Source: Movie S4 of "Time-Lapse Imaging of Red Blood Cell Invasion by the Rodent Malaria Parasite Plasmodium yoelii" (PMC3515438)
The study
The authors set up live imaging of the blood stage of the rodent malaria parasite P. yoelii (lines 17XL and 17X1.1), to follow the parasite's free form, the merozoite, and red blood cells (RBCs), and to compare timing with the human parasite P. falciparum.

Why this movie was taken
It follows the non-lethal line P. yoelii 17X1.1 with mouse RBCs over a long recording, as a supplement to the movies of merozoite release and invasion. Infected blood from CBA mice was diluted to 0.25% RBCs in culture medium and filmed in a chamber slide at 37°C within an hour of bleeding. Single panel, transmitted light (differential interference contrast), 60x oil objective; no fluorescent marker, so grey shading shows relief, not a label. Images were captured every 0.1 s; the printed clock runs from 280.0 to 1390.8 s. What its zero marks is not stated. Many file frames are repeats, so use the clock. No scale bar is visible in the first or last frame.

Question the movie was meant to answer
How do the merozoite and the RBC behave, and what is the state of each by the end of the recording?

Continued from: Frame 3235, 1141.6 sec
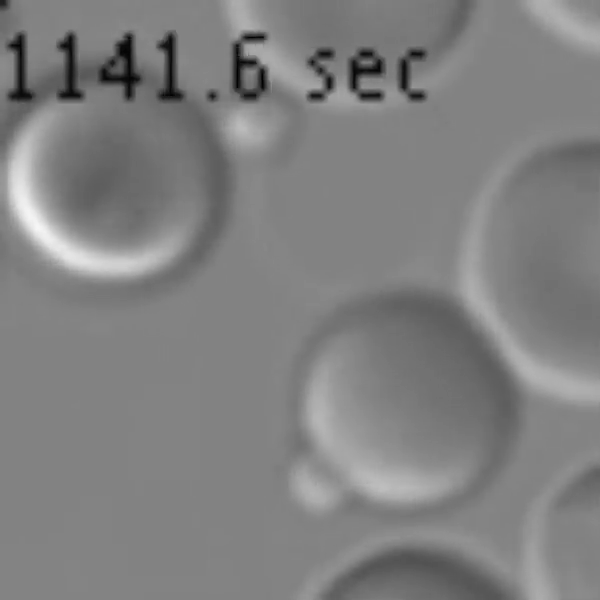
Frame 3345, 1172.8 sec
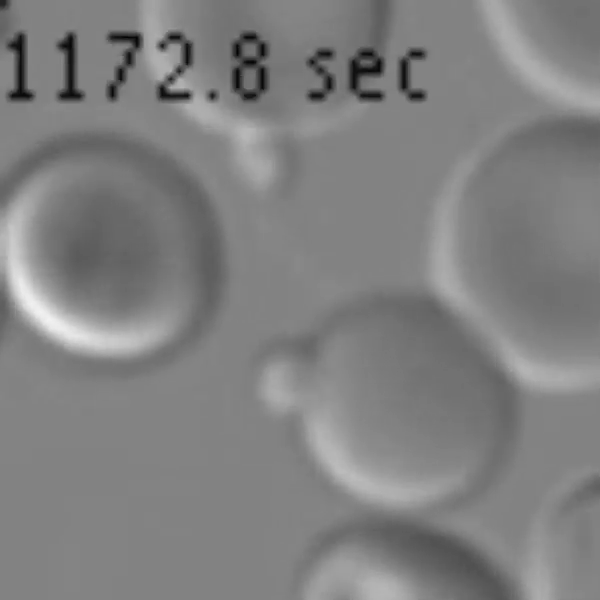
The second host is probably beginning to lyse, as the first did. Its relief softens only slightly to 1170.4 s and then drops by nearly a fifth at 1172.8 s, while its width holds and the dimpled cell keeps a strong rim, so falling refractive index from haemoglobin leakage is likelier than a focus shift. It is not yet a ghost: its outline and some shading remain. The lead-up is slower than before, with over a minute between the first clear bulge and this fading, against roughly 12 s in the first host.

The small body now stands farther out on what looks like a short neck, and moves about a seventh of a turn around the rim, mostly by 1156.0 s. The host probably rotated with it fixed, though sliding is possible. It keeps its relief as the host fades, which would suit an expelled parasite but also a sealed vesicle.

The first ghost's body passes from the dimpled cell to the upper cell's rim, where it looks elongated; neither cell buckles, so nothing shows invasion.

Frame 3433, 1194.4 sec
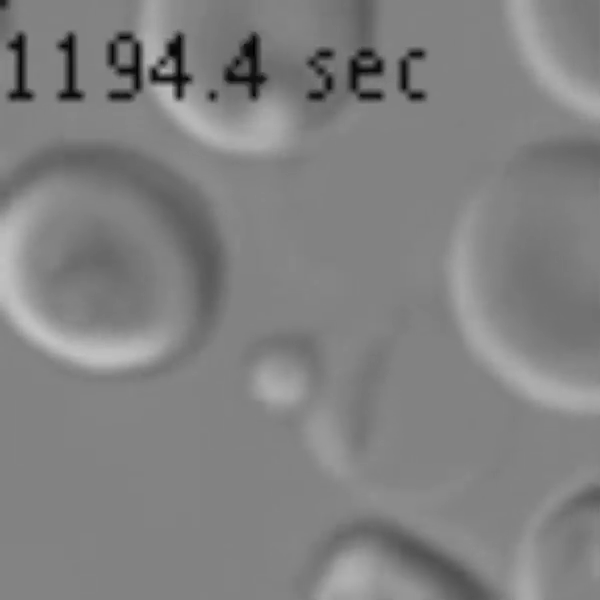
The second host has now almost certainly lysed. The relief loss under way at 1172.8 s runs on to 1180.0 s and is nearly complete by 1182.4 s, while nearby cells stay distinct, so haemoglobin probably escaped in a rapid final rupture. The lead-up was slow, but this collapse, about 10 s in all, is as fast as the first host's. Counted from the first membrane folding to the collapse, it took nearly 11 minutes, against a little over 6 in the first host: about 1.7 times as long.

The emptied shell keeps its size and round outline. A narrow crease inside the rim near the small body, visible from 1180.0 s, is probably a membrane fold, though residual parasite material is possible. The body rounds and keeps its relief, favouring a parasite or a sealed vesicle over an open bleb. Its neck is no longer clear, so attachment is uncertain.

The right-hand red cell rounds out its flattened side as it separates, showing elastic recovery. The first ghost's body overlaps the upper cell's rim from 1182.4 s and then blends into it; overlap or a local indentation is possible, but entry is not shown.

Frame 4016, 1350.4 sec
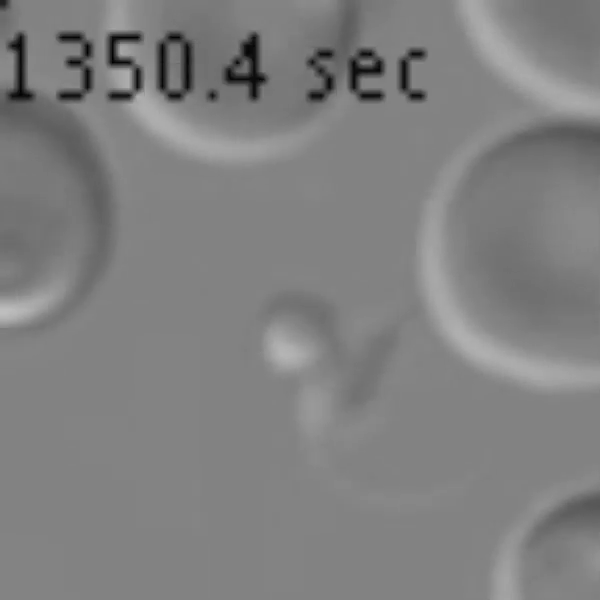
The second host now persists as a ghost, intact for about two and a half minutes after its contents faded, with only faint arcs of its rim still traceable. The attachment I called uncertain now looks real: the small body stays beside the shell and rocks with it, down by about 1230 s, up at about 1250 s, down again near 1310 s and up by 1350.4 s, and the internal crease tilts with it each time. They therefore probably rock as one unit, with the body fixed to the membrane. The crease's persistence favours a stable fold or residual parasite material over a passing wrinkle, but a parasite inside cannot be distinguished from one expelled.

A bright spot, probably the first ghost's body, wanders widely across the upper cell's outline: from the lower rim to the middle by about 1240 s, away by about 1275 s, and back near the other side from about 1317 to 1348 s. A spot that roams so freely, on a cell that stays round without buckling or spikes, probably lies above or below it, so overlap is likelier than invasion. The dimpled cell flexes briefly where it meets this cell, yet remains uncrenated, unlike both lysed hosts.

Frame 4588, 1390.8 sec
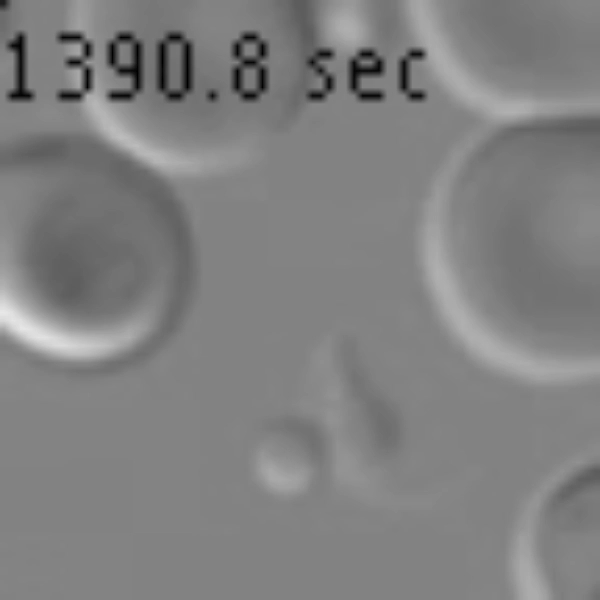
The second host ends as an emptied shell that turns as one piece with its small body. The body stays at the upper left of the ghost until about 1365 s, swings to the lower left by about 1380 s, and the crease rotates by a similar angle, roughly a seventh of a turn; both then nearly stop. This strengthens the case for a body fixed to the membrane. The crease now has a broader, shaded lower end, still either a fold or parasite remnant.

The bright spot on the upper cell moves to its edge from about 1360 s and lies outside the rim by 1388.8 s, so it had only overlapped that cell. The dimpled cell presses against the upper cell and flattens slightly, yet stays uncrenated. A small ring-like form lies beside its dimple at 1352 to 1362 s and in the last images, so it may hold a young parasite, unproven without a stain.

By the end, both attacked hosts have probably lost their haemoglobin, and neither supports visible parasite growth. The bodies that emerged before lysis are probably expelled merozoites, though sealed vesicles remain possible. In *P. falciparum*, merozoites lacking the protease SUB2 leave red cells rounded and then lysed, sometimes ejecting the parasite (PMC7723409); failed membrane sealing could act here too, but nothing in this movie tests it.

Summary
Mouse red cells are soft, membrane-bound bags of haemoglobin that a merozoite must enter to multiply. Here two neighbouring red cells were probably attacked, and both failed as hosts. The companion Movie S2 shows the same field and clock: an infected cell burst at about zero, so the small bodies are probably its merozoites.

In the first cell, a body reached the rim at about 285 s, the membrane folded deeply (294.4 to 304 s) and relaxed, and the body rested at the rim and sank in by 335 s. The cell turned angular, crenated (390.4 to 520 s), and was a smooth sphere by 596.8 s. A body protruded from 656.8 s, and the cell lost its contrast between about 668 and 678.4 s, probably as haemoglobin escaped through lysis.

In the second, a body touched the rim at about 527 s and the membrane folded in two bouts (536.8 to 553.6 s). After a pause, a pit opened at 580 s. The cell shifted between notched and teardrop forms, became a near-sphere by 1074.4 s, extruded a body (1098.4 to 1132 s) and lost most contrast between 1172.8 and 1182.4 s.

The changes fit spare membrane first folding, then being used up by swelling or membrane loss until the cell could not stretch. Other red cells in this field flexed but stayed uncrenated, favouring a local cause; in Movie S2 a third cell, outside this field, was also contacted and folded.

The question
The movie answers partly. The red cells' fate is fairly clear: after an apparent attack each deforms (294.4 to 520 s; 536.8 to 652 s), rounds up (596.8 s; 1074.4 s) and ends as a ghost (712 s; 1182.4 to 1390.8 s). Lysis is inferred from lost contrast, since haemoglobin is unlabelled.

The merozoite's behaviour is less certain. Contact, buckling, rest and apparent entry are seen in order at 285 to 335 s; entry into the second host was never resolved, and crenation alone does not prove it. By the end a small body remains fixed beside the second ghost, and a spot that is probably the first ghost's body ends outside the upper cell. These are probably expelled merozoites. The movie does not show whether they are alive. No parasite grows in either ghost; a dimpled neighbour carries a small recurring spot, perhaps a young parasite from an earlier invasion.

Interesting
1. A body emerged before the abrupt contrast loss in both hosts (656.8 s; 1098.4 s). In *P. falciparum*, merozoites lacking SUB2 leave cells rounded, then lysed, sometimes with ejection (PMC7723409), so failed sealing is a candidate. Or tension might drive out both parasite and haemoglobin. Film fluorescent parasites in red cells with labelled membranes and a sealed-in dye, and vary osmolarity.

2. The hosts rounded without regaining a dimple, and the second took about 1.7 times as long from first folding to lysis (nearly 11 against just over 6 minutes). Host reserve of membrane, or completeness of entry, may set the delay. Two cells make this tentative. Measure volume and area in three dimensions, image calcium, and compare 17XL with 17X1.1 across many cells.

3. The second body and the ghost's crease rocked together (about 1230 to 1380 s), so the body is probably tethered. A tether might stop a merozoite from reinvading; the first ghost's body also met cells without causing buckling, though it may simply be dead or spent. Label the junction protein RON4, add a viability dye, and use electron microscopy on the same cell.

